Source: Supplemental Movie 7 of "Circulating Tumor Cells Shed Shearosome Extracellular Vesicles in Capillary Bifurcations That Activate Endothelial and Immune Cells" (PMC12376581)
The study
The authors push tumour cells through microfluidic channels shaped like branching human capillaries, under physiological pressures (about 10–30 cm H2O), and film by live fluorescence microscopy how the cells behave at the branch point. They vary channel geometry, pressure and cell type.

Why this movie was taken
It belongs to the part of the work that follows the condition of cells during transit. It shows an MDA-MB 231 human breast cancer cell in bifurcation variant EWA (equal daughter channels, wide angle, asymmetric); constricted channels are 7 µm high. Green is Calcein-AM, a cytoplasmic dye of live cells that is retained while the cell membrane is intact; blue is Hoechst-33342 (nucleus/DNA). Single panel, channel walls not labelled. No clock or scale bar is visible in the two frames seen, and the frame interval is not stated. The file has many repeated frames, with only about 5 distinct images. Whether the cell was drug-treated is not stated.

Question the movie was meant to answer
What happens to the cell's cytoplasmic and nuclear signals, in shape, position and brightness, while it is at the bifurcation?

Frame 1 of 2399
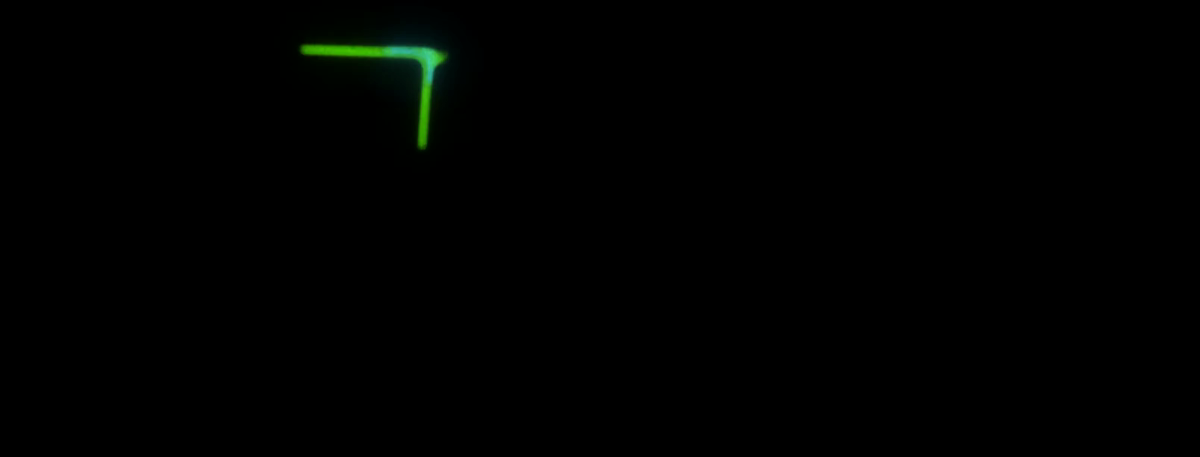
A single MDA-MB-231 breast cancer cell is wedged across a capillary-like branch point, its body moulded by the walls into two long, thin arms. A cell this size must elongate to enter a 7 µm-high channel: its membrane unfolds, its cortex yields and its cytoplasm flows, while the stiffer nucleus usually limits passage. At a fork, pressure can drive the cell into both daughters at once, so it must either retract one arm or be stretched between them.

Calcein fills both arms out to rounded tips, so the membrane is still holding the dye and the cell was alive when loaded. Hoechst marks a nucleus drawn out and bent around the junction, with chromatin reaching into both arms but more of it in the longer one; whether the nuclear envelope is intact cannot be judged. A short tapered point projects from the outer side of the bend. This is probably the cell's rear leaving the parent channel, with the two arms in the daughters, although the walls and flow direction are not visible.

The experiment asks whether this cell resolves into one branch, stays straddled, or fails. Movement of both signals together would indicate transit, whereas abrupt calcein loss would suggest membrane rupture.

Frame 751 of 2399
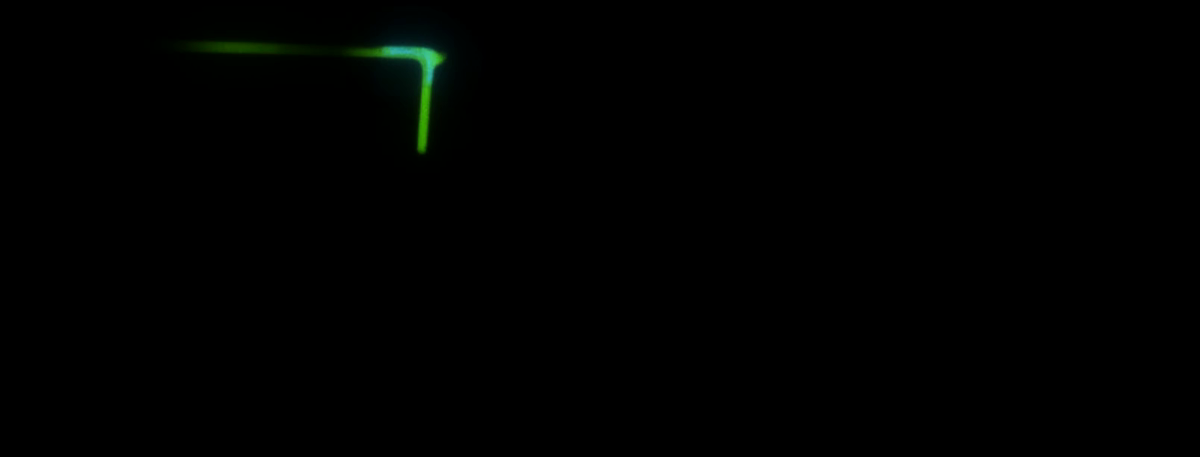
The long arm has probably ruptured and is spilling cytoplasm into its daughter channel. Until this image the cell had held both arms: the two tips crept forward together by only about 4% of each arm's length, and calcein fell by just a few percent, so the membrane was still sealed under load. Now the long arm's rounded tip is gone. A dimmer, blurred slug of calcein lies well beyond it, separated by a gap about a tenth as bright as the old arm from a stump that fades gradually away from the nucleus. Another MDA-MB-231 cell in this study keeps a bright, rounded, closed tip after shedding a fragment. The soft stump here therefore argues against a clean pinch-off, although the slug itself could be free dye or a shed piece of the arm smeared by fast motion.

The damage looks local. The short arm stays bright with a sharp tip, and the Hoechst-labelled nucleus remains bent over the junction without visible spilling of DNA. The nucleus is probably wedged tightly enough to slow dye draining from one arm to the other. Pressure pushing the cell into both daughters while the nucleus anchors it could raise membrane tension until the long arm fails. The break falls between two successive captured images, so its speed cannot be measured.

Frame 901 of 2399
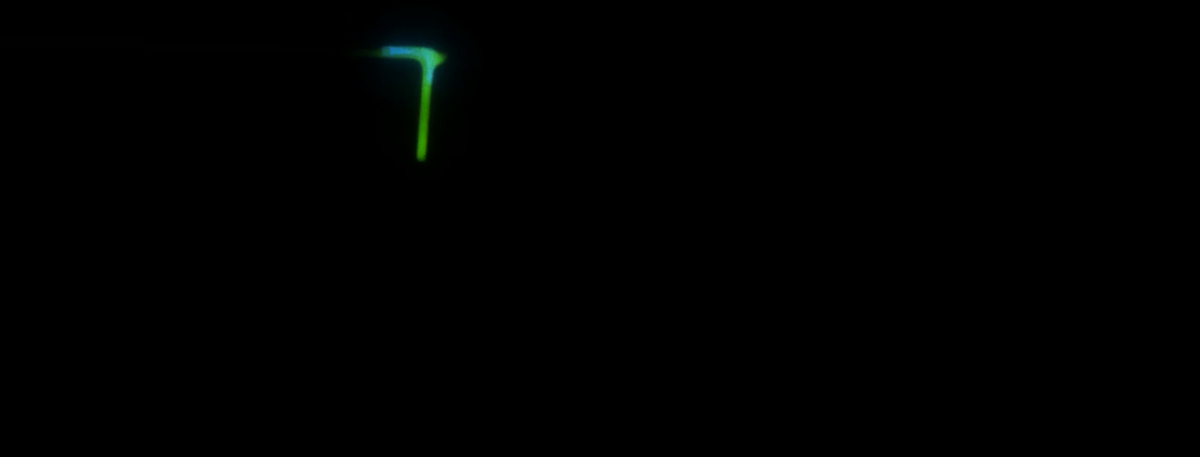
The cell keeps losing cytoplasm through the broken long arm and has not resealed. The escaped calcein slug has cleared from the daughter channel, and the stump is reduced to a faint wisp beyond the nucleus. Continued loss from the attached body supports an open rupture over a clean pinch-off, after which the remaining cell should have kept its dye.

Depletion now reaches past the nucleus, so the loss is no longer confined to the long arm. Calcein has thinned by more than a third over the nuclear end in the long arm, leaving Hoechst to dominate there. The short arm has lost about a quarter of its brightness on its nuclear side while its far end has not dimmed. Bleaching should not make this gradient, and the intact cell lost only a few percent over the earlier images; dye is probably seeping around the wedged nucleus toward the break, which slows drainage without sealing it.

The short arm has advanced farther in this one step than in all the earlier images together, with a rounded, apparently closed tip, probably pushed by the applied pressure. The nucleus stays in place, with no visible DNA release.

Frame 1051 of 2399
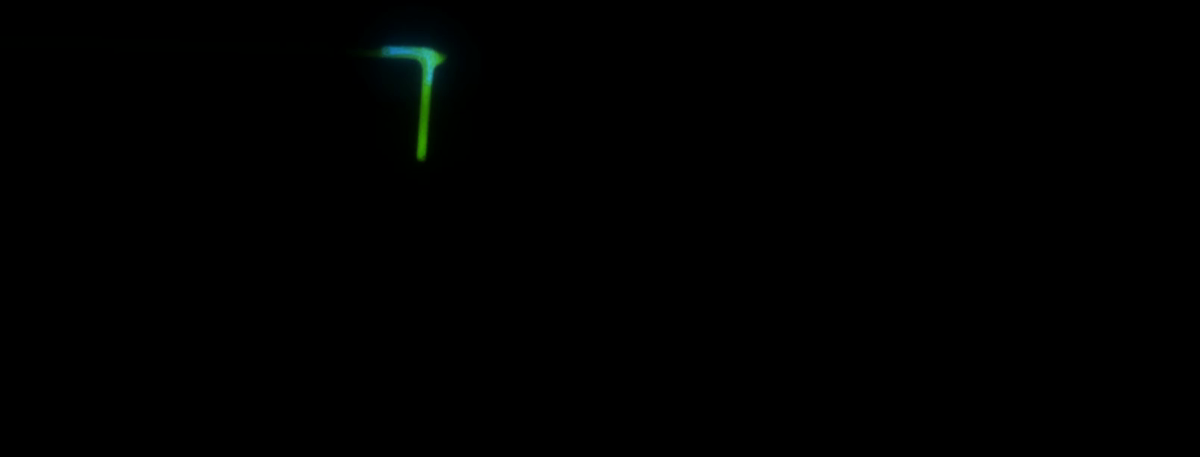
The cell shows no resolvable change: the nucleus is bent over the junction as before, the short arm ends at the same place, and calcein keeps the same gradient, dimmest toward the broken arm and brightest toward the short arm's far end. Even the faint wisp beyond the nucleus is unchanged. Free dye in a flowing channel should keep spreading or be carried away, so this is probably the same captured image held over many frames rather than a cell that has come to rest.

The interval therefore cannot show whether the leak has slowed, the membrane has resealed or the short arm has stalled. The earlier reading of an open rupture with a wedged nucleus stands, neither strengthened nor weakened. A later distinct image could separate these: further calcein loss would mean the cell is still open, while a steady level would fit resealing or a blocked leak.

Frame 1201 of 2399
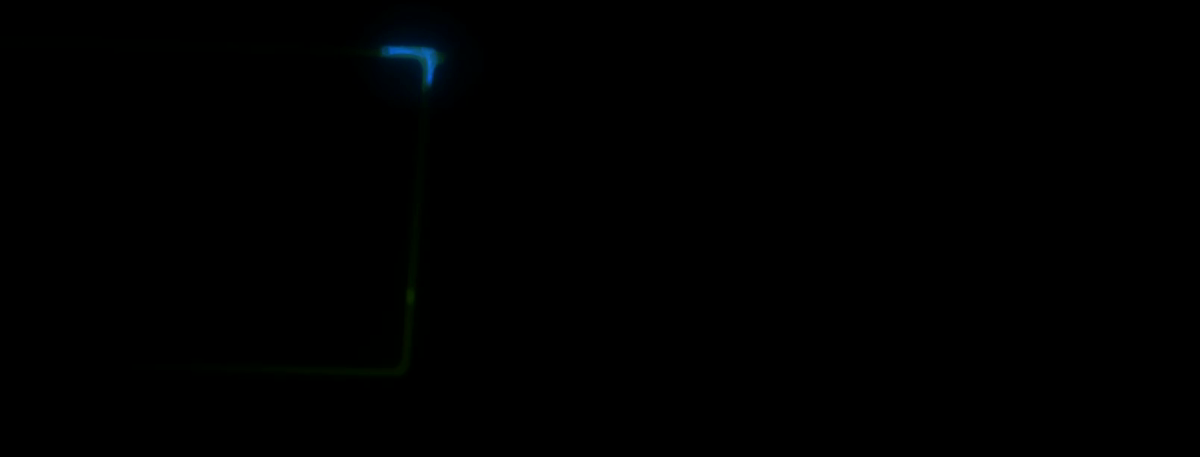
The short arm fails in this interval, and the cell loses nearly all its remaining cytoplasm into the second daughter channel. Its bright calcein column first collapses into a dim trail that already reaches the channel's next bend, with a compact brighter patch just beyond the old tip. By frame 1201 the dye has run well past the bend. The patch has moved more than the arm's former length, yet it lags behind the dye front, fills the channel's width and keeps its size and sharp ends. Free cytoplasm should smear as the trail does, so the patch is probably a membrane-bound piece of the arm's tip, sheared off as the arm broke and pushed along the walls. With one arm already open, continued pressure probably overstretched the other, though the tear itself falls between images.

The nucleus stays lodged at the junction with the same bent outline and no visible DNA streaming away, while calcein in the tapered rear point has dropped to less than half. Hoechst reads about 15% brighter than before the short arm failed, but it rises in step with calcein loss, so greater access of Hoechst to DNA cannot be told from the removal of overlying dye. What remains is probably a dead, membrane-broken remnant. Related experiments score death as calcein-negative, Hoechst-positive and propidium-positive cells (PMC13197843), and propidium is absent here. Dye leaving by both daughters also supports the rear point facing the parent channel.

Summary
A cell pressed into a fork must deform its cortex and nucleus to follow one daughter, or be stretched between both. This cell first straddled the junction intact for five captured images, its two calcein-filled arms creeping forward by about 4% and the nucleus bent between them. By frame 751 the longer arm had lost its tip and a slug of calcein lay downstream, probably because the membrane had torn. By frame 901 that slug had gone, calcein had thinned over the nucleus, and the shorter arm had lengthened while dimming on its nuclear side. Frame 1051 still showed that same held image. The next image caught the shorter arm emptied, with a dim trail of dye and a compact fragment just beyond its old tip. By frame 1201 the dye had run past the channel's bend, ahead of the fragment.

After frame 1201 the remnant stayed lodged while the dye washed out of the second daughter into its wider outlet. The fragment rounded the bend, advanced in roughly even steps with steady size and brightness, and became round at the channel mouth, where it remained to the end. That behaviour fits a membrane-bound large vesicle better than a slug of free cytoplasm. The cell therefore seems to have failed in two steps, one arm after the other, shedding at least one fragment, probably because applied pressure stretched it around an anchored nucleus. Elapsed times are unknown, and both breaks fall between captured images.

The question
The movie answers this largely. Calcein goes from two filled arms, to one broken and one intact arm (751), to a graded, lengthening short arm (901), to near-complete loss (1051 to 1201) with a surviving downstream fragment. Hoechst stays at the bifurcation, bent into both daughters with nearly the same outline throughout and no visible DNA release. It brightens by roughly 40%, mostly while calcein is being lost. Real extra Hoechst binding in a leaky cell, relief from overlying calcein, and an effect of the colour merge cannot be separated. The part of the nucleus in the second daughter was tapered from the start and looks at most slightly narrower at the end. Membrane rupture is the best explanation, but no membrane or death marker confirms it. One cell and about 16 captured images without a clock give an order of events, but no absolute rates and no frequency.

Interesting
1. The two arms emptied at different times. The nucleus may act as a plug that slows exchange between them. Moderately sure. Bleaching calcein in one arm of an intact straddling cell would test this, as would softening the nucleus by lamin A/C depletion.

2. The short arm lengthened while its calcein dimmed nearest the nucleus and stayed bright at its tip. Dye may have seeped back toward the first break, as I proposed, but channel fluid may instead have entered the torn cell and pushed its cytoplasm forward. Unsure which. A membrane-impermeant dye in the medium would show inflow, and a membrane label would show whether the arm stayed sealed.

3. A fragment kept its calcein after its parent had lost nearly all of its own. It carries no detectable Hoechst. It may have sealed as the short arm broke, so shedding and lysis could be two outcomes of the same overstretch. Fairly sure it is membrane-bound, less sure when it sealed. A membrane label and faster imaging would show whether pinching or tearing came first. The earlier slug from the long arm could also contain a shed piece, but it left view before this could be judged.

4. The nucleus carries a small, dimmer cap at its end in the long arm, already present in Hoechst at frame 1 and easier to see in the merge once calcein has gone. This could be a chromatin-poor bleb where the envelope herniated, or merely cytoplasm beside the nucleus under Hoechst glow. It therefore does not date to the rupture. Low confidence. Lamin labelling, an NLS reporter and a cGAS reporter could distinguish these.

